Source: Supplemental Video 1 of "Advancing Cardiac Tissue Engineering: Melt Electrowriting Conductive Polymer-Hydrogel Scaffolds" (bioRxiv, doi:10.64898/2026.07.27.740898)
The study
The authors print microfibre scaffolds of the polymer PCL with a rhomboid mesh, coat some with gold or polypyrrole intended to make them electrically conductive, and combine them with human iPSC-derived cardiomyocytes (WTC11 line) in a fibrin hydrogel. Uncoated PCL scaffolds are the controls.

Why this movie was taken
It is part of the functional test of the coated scaffolds. It shows a construct with a 20-layer, gold sputter-coated scaffold (coating about 22 nm thick), punched as a 6 mm disc and seeded with about 2 million cardiomyocytes. Single panel, transmitted light, with no fluorescent marker. The dark crossing lines are the scaffold fibres; the cell-laden fibrin gel lies around and between them. The scaffold design chosen for cell work has rhomboid unit cells with nominal diagonals of 1 and 0.5 mm. Constructs were cultured for up to 2 weeks; no electrical pacing is mentioned. The day of filming, frame interval and scale bar are not given. Many frames are duplicates.

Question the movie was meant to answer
Does the construct show any contractile activity, and if so, where, how regularly, and does the scaffold move?

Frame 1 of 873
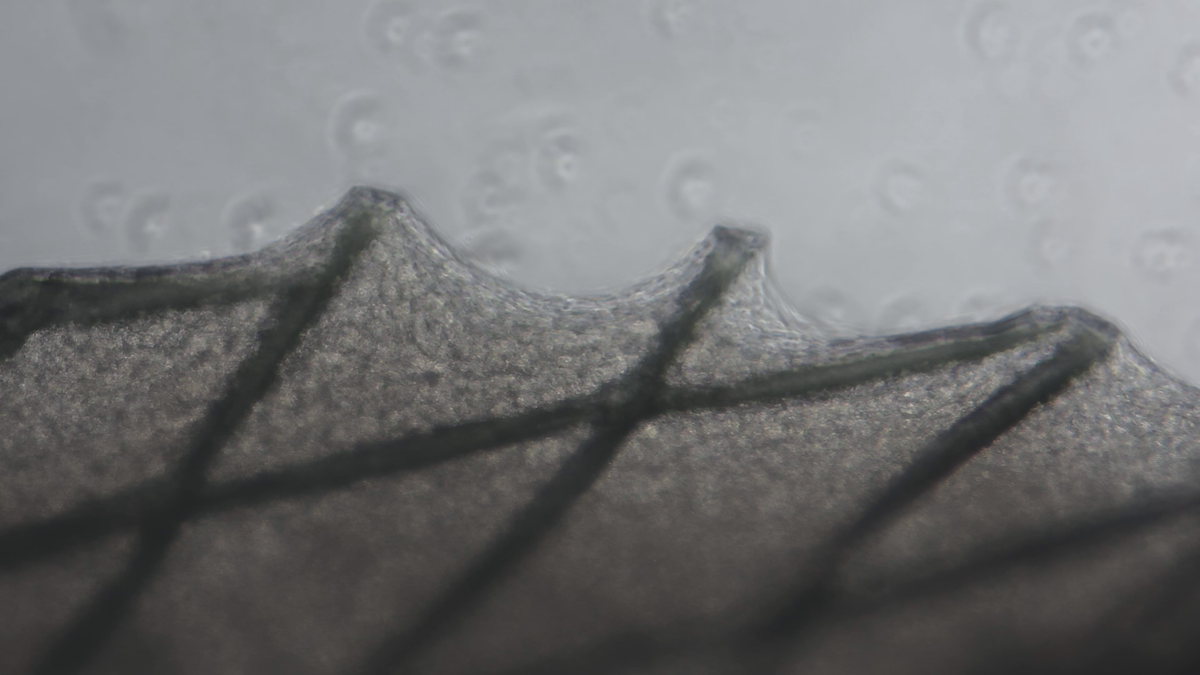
Human iPSC-derived cardiomyocytes fill a fibrin gel held by gold-coated PCL fibres, forming a small piece of engineered heart muscle seen here at its cut rim. In such cells generally, spontaneous depolarisation opens L-type calcium channels, calcium release from the sarcoplasmic reticulum follows, and sarcomeres shorten. Gap junctions, where they have formed, pass the excitation between neighbours so that many cells pull together, while the fibrin and fibres carry the force and recoil elastically. With no pacing mentioned, any beat should arise from the cells themselves. The movie tests whether they beat, how regularly and over what area, and whether their force bends the mesh; without a control alongside, it cannot show that gold improves coupling.

The tissue is probably already under sustained tension, although nothing in one frame reports force. Its free margin curves inward between projecting fibre ends, as expected when cells compact fibrin against fixed anchor points, but gel casting and wetting of the fibres could give the same shape. Fine streaks follow the margin and converge on the fibre tips, probably cells and fibrin aligned along the tension. Densely granular, cell-rich gel fills the mesh openings and thickens inward, where less light passes. A single frame cannot distinguish rest from contraction, nor show whether the cells are electrically coupled.

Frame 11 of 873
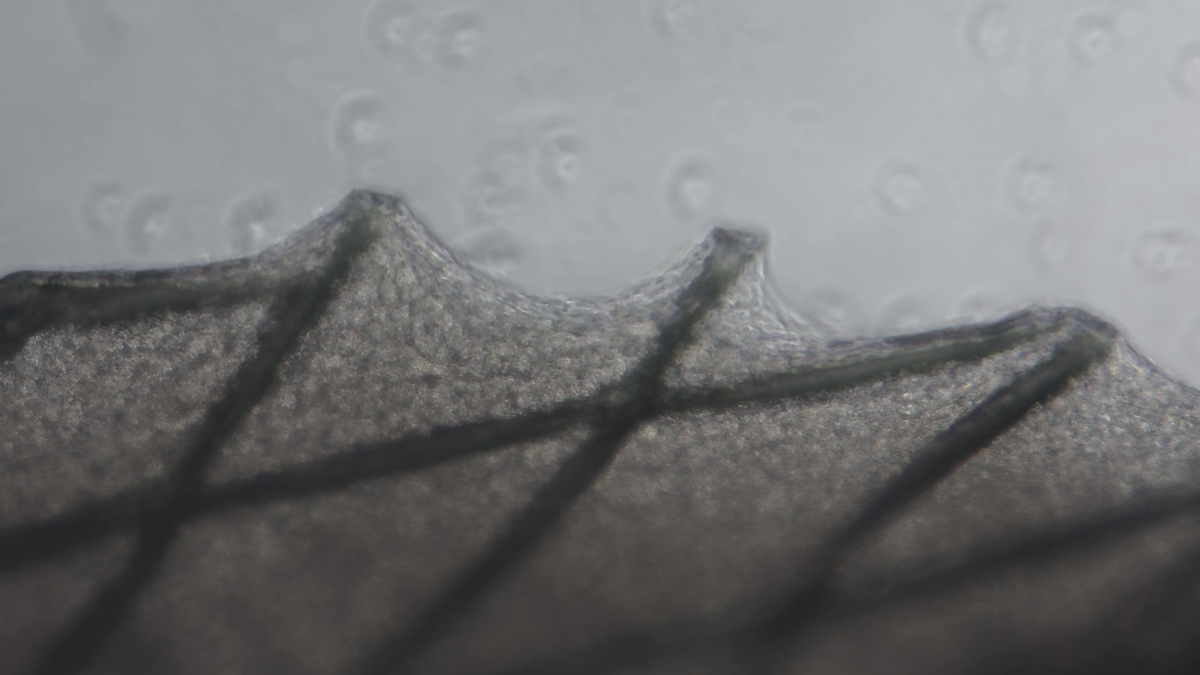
The cardiomyocytes are contracting, and most of the pull beside the long tip already falls within this interval. The construct first slides slightly along its rim toward the long-tip side, all three tips and the gel together, with little inward movement. From about frame 7 the rim is then drawn inward, fastest along the margin fibre and the long tip, about half as far at the middle tip and least at the farthest tip. Particles outside the tissue hold their positions, which argues against stage drift.

Sarcomere shortening in many cells is the probable source, with fibrin passing their pull to the attached fibres. The opening slide carries the whole view almost as one piece, so it is probably passive, either a pull from tissue outside the view or the tail of an earlier relaxation. The later inward phase is different, because gel and fibres near the rim close up toward the interior. Its lead on the long-tip side could mean that cells there fire first or that the mesh is more compliant there; it does not establish a conduction path.

The movement has not yet reversed, so recoil and repetition are needed to call it a beat and rule out a slow passive shift.

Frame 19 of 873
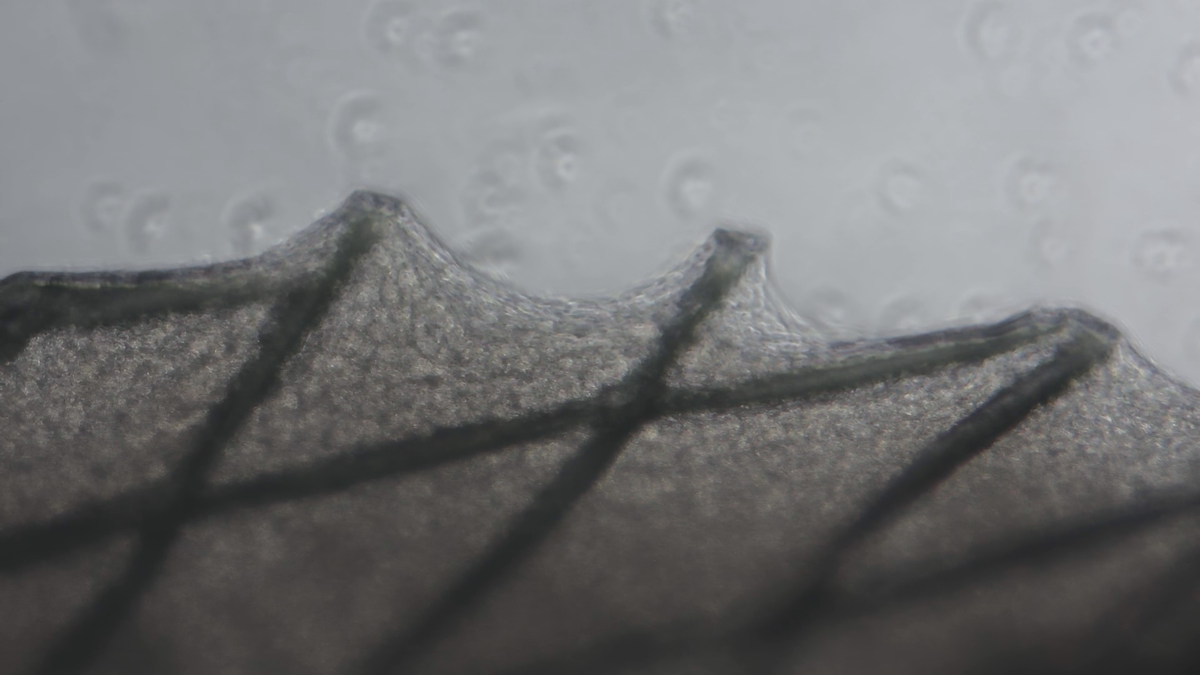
The cardiomyocytes carry the contraction to its peak beside the long tip while it is still building farther along the rim. All three tips and the margin fibre move further inward by comparable amounts, so the middle and farthest tips are catching up rather than starting alone. At the same time the construct swings back along the rim, toward the farthest tip. The margin fibre and long tip have almost stopped by the end of the interval, and particles outside hold still.

Between rim and interior the gel is now shortened by about 1% in every part of the view, but the long-tip side reaches this first and the middle and farthest parts a few frames later. Local shortening on the far side suggests that cells there contract too, instead of only being dragged. The delay could reflect later activation, or a pull that arrives late through fibrin and mesh, so it is not evidence of a conducted wave.

Sarcomeres are probably still bearing force. Without recoil, slow passive creep remains possible, and a beat is still unproven.

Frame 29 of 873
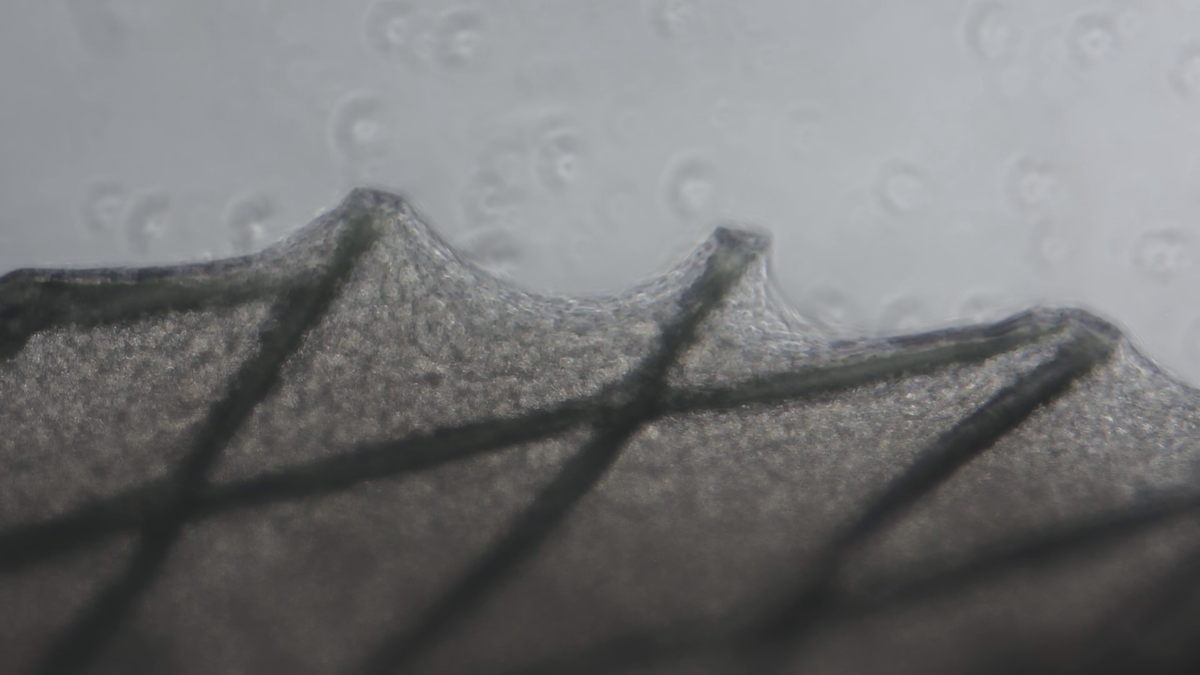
The cardiomyocytes beside the long tip are relaxing while the far side still holds its contraction. The margin fibre and long tip give back well over half of their inward movement with their gel, mostly late in the interval. The middle tip gives back about a third, and the farthest tip moves slightly further inward before returning to where it began the interval. Particles outside stay put, so stage drift is unlikely. The gel beside the long tip has almost regained its resting length, while that near the farthest tip is still partly shortened.

This reversal favours a contraction over the slow one-way creep left open earlier. In cardiomyocytes generally, SERCA returns calcium to the sarcoplasmic reticulum and the sodium-calcium exchanger removes some from the cell, so cross-bridges detach. Stretched fibrin and displaced PCL fibres would then spring back, and the fibre's return with the gel suggests largely elastic loading.

The earliest region to move is also first to recover, which could reflect local activation or greater mesh compliance. One partial cycle says nothing about rhythm; a repeat is still needed.

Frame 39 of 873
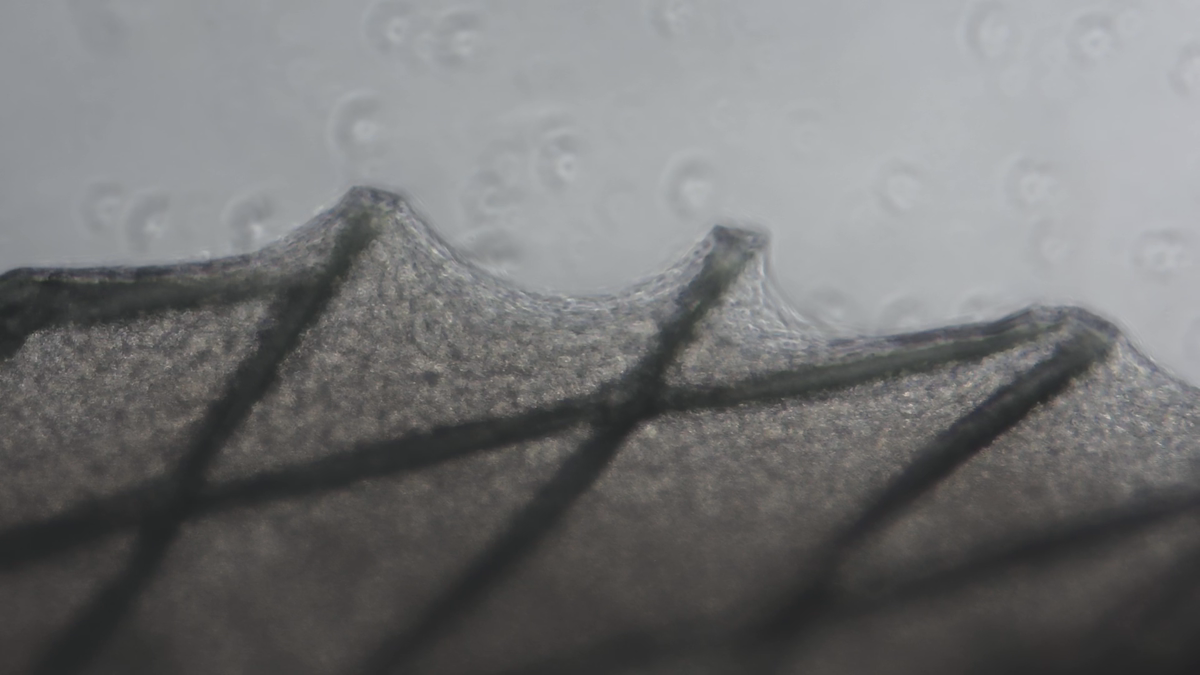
The cardiomyocytes finish relaxing, and the whole rim returns to its starting position within this interval. The far side, which was still held, makes nearly its whole outward recoil here, mostly in the first few frames. The long and middle tips complete theirs alongside it, and the construct slides back along the rim toward the long-tip side. The gel briefly lengthens slightly beyond its starting length before settling, while particles outside stay still.

The regions therefore shorten one after another but end their relaxation almost together. Cells on the far side were probably activated later, or strain stored in fibrin and PCL was released later there; the mechanical link through the mesh makes these hard to separate. The slight overshoot fits elastic recoil of the gel and mesh once cross-bridges let go.

The complete reversal makes slow one-way compaction a poor explanation. The last movement along the rim repeats the slide that opened the first contraction, which hints at another cycle, but a second inward pull is needed to establish rhythmic beating.

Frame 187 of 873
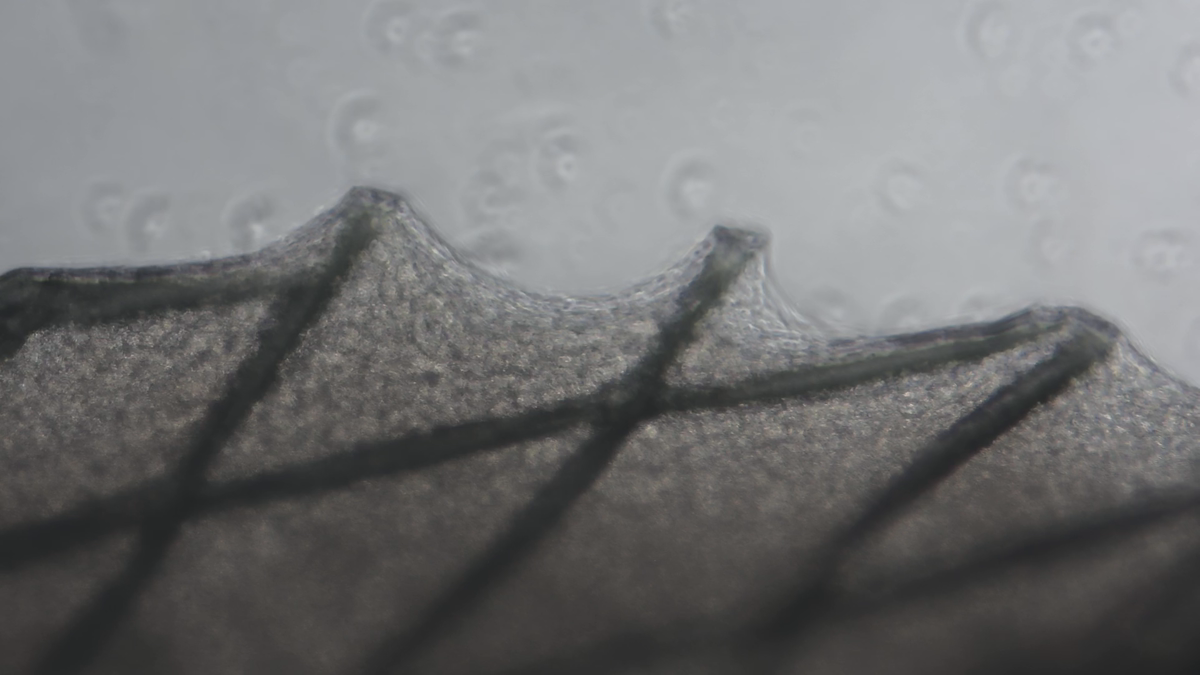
The cardiomyocytes are contracting repeatedly, so the reversible movement at the start now counts as a beat. Four more contractions follow in this interval, about 37 frames apart and of nearly equal size. In each, gel and fibres are drawn inward, swing along the rim and ease back together, while particles outside stay put. The long tip moves furthest, by roughly a tenth of a fibre's width, and the farthest tip about half as far and a few frames later. With no pacing mentioned, the likely driver is spontaneous depolarisation of the cells; their contact with gold says nothing yet about coupling.

The latest beat ends near rest, and the margin's curves, the fibre crossings and the tips match their earlier positions. Fibrin and PCL therefore seem to recoil elastically each time, with no visible lasting compaction or bending of the mesh.

The frame interval is unknown, so neither beat rate nor relaxation speed can be given.

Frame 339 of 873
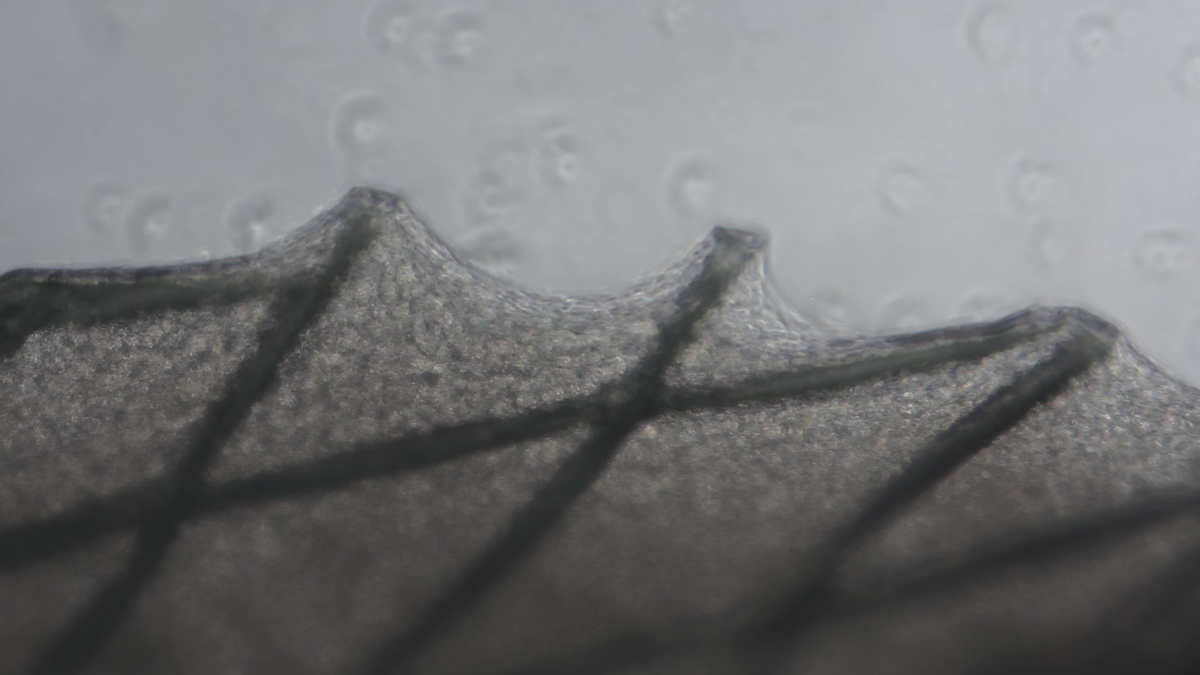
The cardiomyocytes are still beating, and the construct is in a steady state. Four more contractions follow, again about 37 frames apart and of the same size, and the next is just beginning at the end of the interval. In the latest cycle the margin fibre, all three tips and the gel around them shift inward and return, the farthest tip again least and last, while particles outside hold still. The even spacing fits a stable spontaneous pacemaker among the cells.

The margin's curves, tips and fibre crossings return to their earlier positions between beats, so repeated loading has left no visible creep, detachment or compaction. The cells probably clear enough calcium after each beat to relax before the next, with no sign of a sustained contracture.

The small excursion need not mean weak cells: the mesh probably resists shortening, so much of their force may appear as tension rather than movement. Without fibre stiffness or calibrated displacement, force cannot be estimated, and the steady beating does not reveal any effect of the gold.

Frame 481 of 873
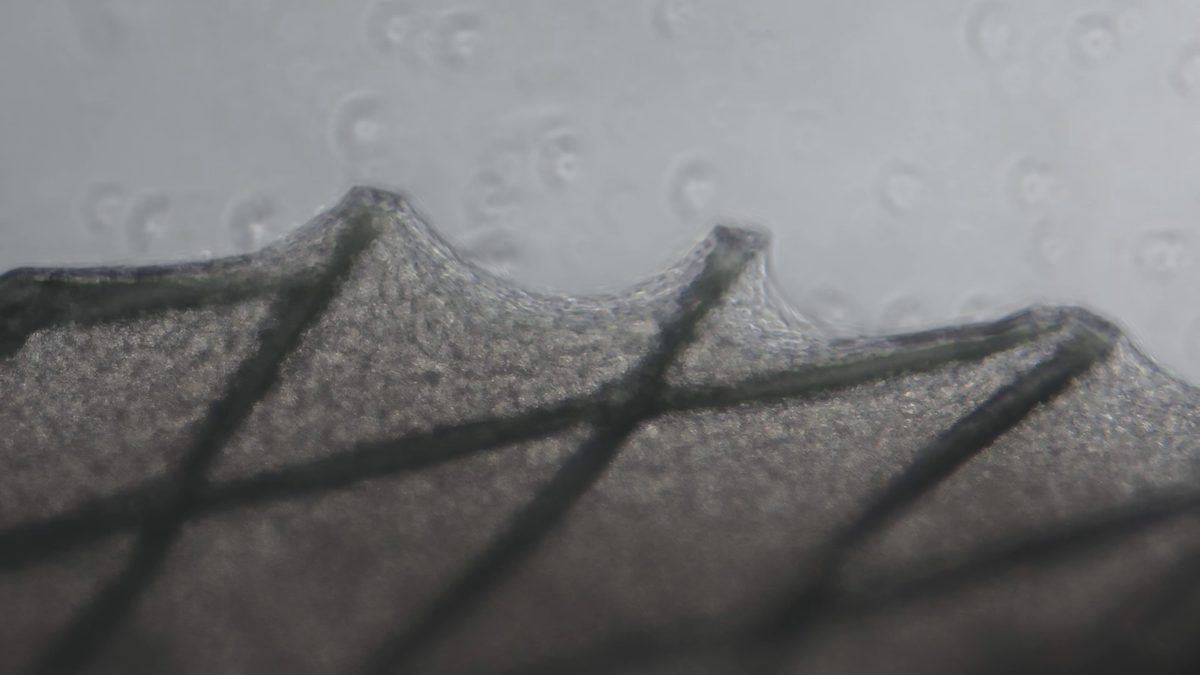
The cardiomyocytes are still beating, with no visible change in the state of the tissue. Four contractions follow at the same spacing. In the latest cycle the margin fibre and the gel beside the long tip start near rest, are drawn inward, hold briefly and ease back out, while particles outside keep still. Each beat returns the tissue to nearly the same resting shape, so calcium removal and cross-bridge detachment probably keep pace with excitation, and fibrin and PCL continue to recoil without visible creep or loosening from the cells.

The farthest tip takes part in every beat, moving about half as far inward as the long tip and starting roughly six frames later, about a sixth of a cycle. The late pull seen there in the first beat was therefore no accident of one cycle. A fixed delay fits cells that fire in a fixed order along the rim, but viscoelastic gel and a compliant mesh could also delay the pull; only a calcium or voltage signal would separate them.

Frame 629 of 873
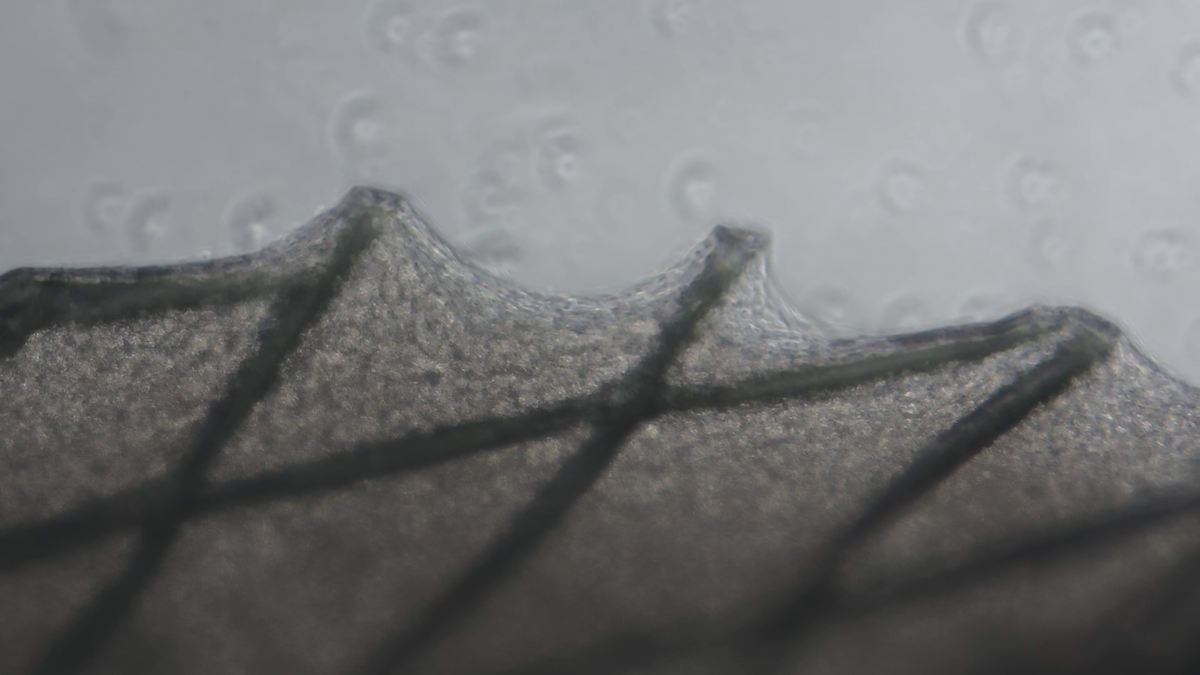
The cardiomyocytes keep beating from an unchanged resting state. Four more contractions follow about 37 frames apart, none missed and none extra. In the latest cycle the margin fibre and the gel beside the long tip start near rest, move inward, stay there for part of the cycle and ease back out by its end, while particles outside hold still. The resting tips, crossings and margin curves match the previous sample, so there is still no visible compaction, fibre slippage or contracture.

Sustained beating without mentioned pacing fits the automaticity of iPSC-derived cardiomyocytes. In many isolated cells a weak inward-rectifier potassium current leaves the membrane depolarised and spontaneously active [PMC10751953]. Low current is not universal, though: fibrin-type engineered heart tissue can beat spontaneously with a resting potential close to that of adult heart muscle [PMC5918194]. Pacemaker current and calcium cycling may therefore also drive cells to threshold here, and the movie cannot say which.

Gel and fibre share each excursion, so many cells probably contract within a short time of one another, although the far side still follows with its small delay and the stiff fibres could average out unsynchronised pulls.

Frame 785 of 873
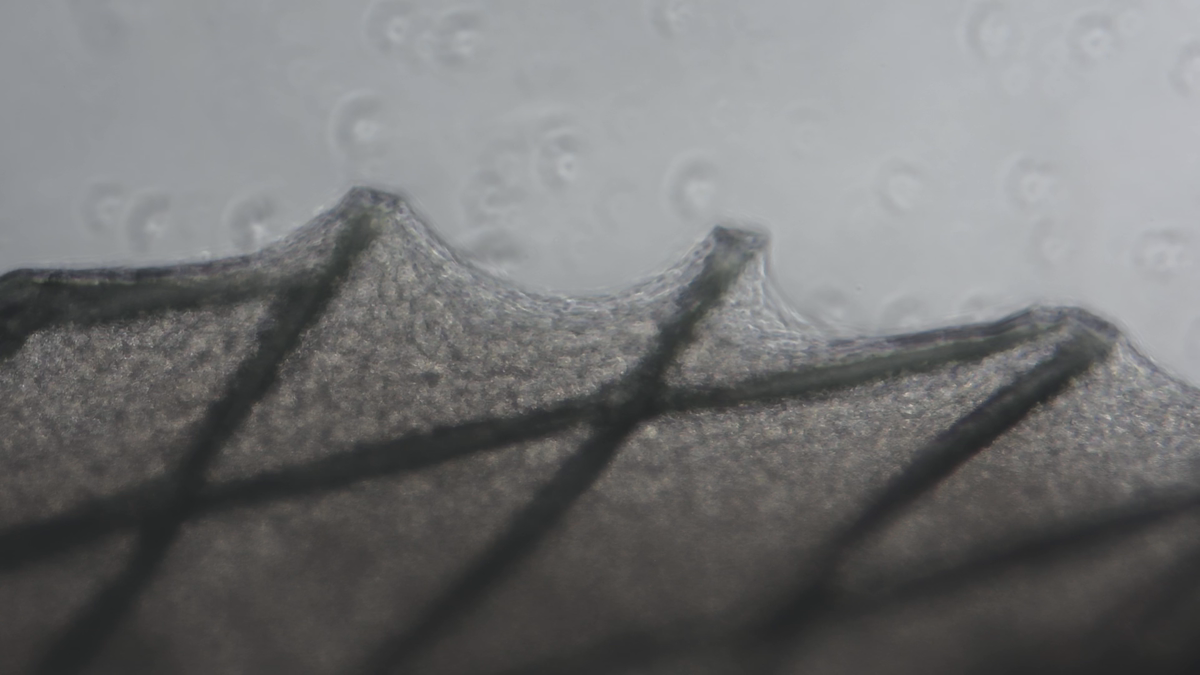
The cardiomyocytes are still beating near the end of the movie, and the tissue's resting state is unchanged. Four contractions follow at the usual spacing. In the latest cycle the margin fibre and the gel beside the long tip move inward early, stay there for several frames, then ease back out together, and the next pull is just starting as the interval ends. The tips, crossings and margin curves match the previous sample, so gel and fibres still appear attached, with no visible lasting deformation or contracture.

Persistent beating means the cells are still meeting the ATP cost of cross-bridge cycling and calcium pumping. The rim is probably well placed for this because oxygen and nutrients reach it directly from the medium; the darker interior of the disc cannot be judged from this view.

The construct is therefore contractile and moves its scaffold throughout the view: all three tips and the fibre crossings shift with each beat, furthest at the long tip. Contraction across the whole disc and any benefit from gold remain unproven.

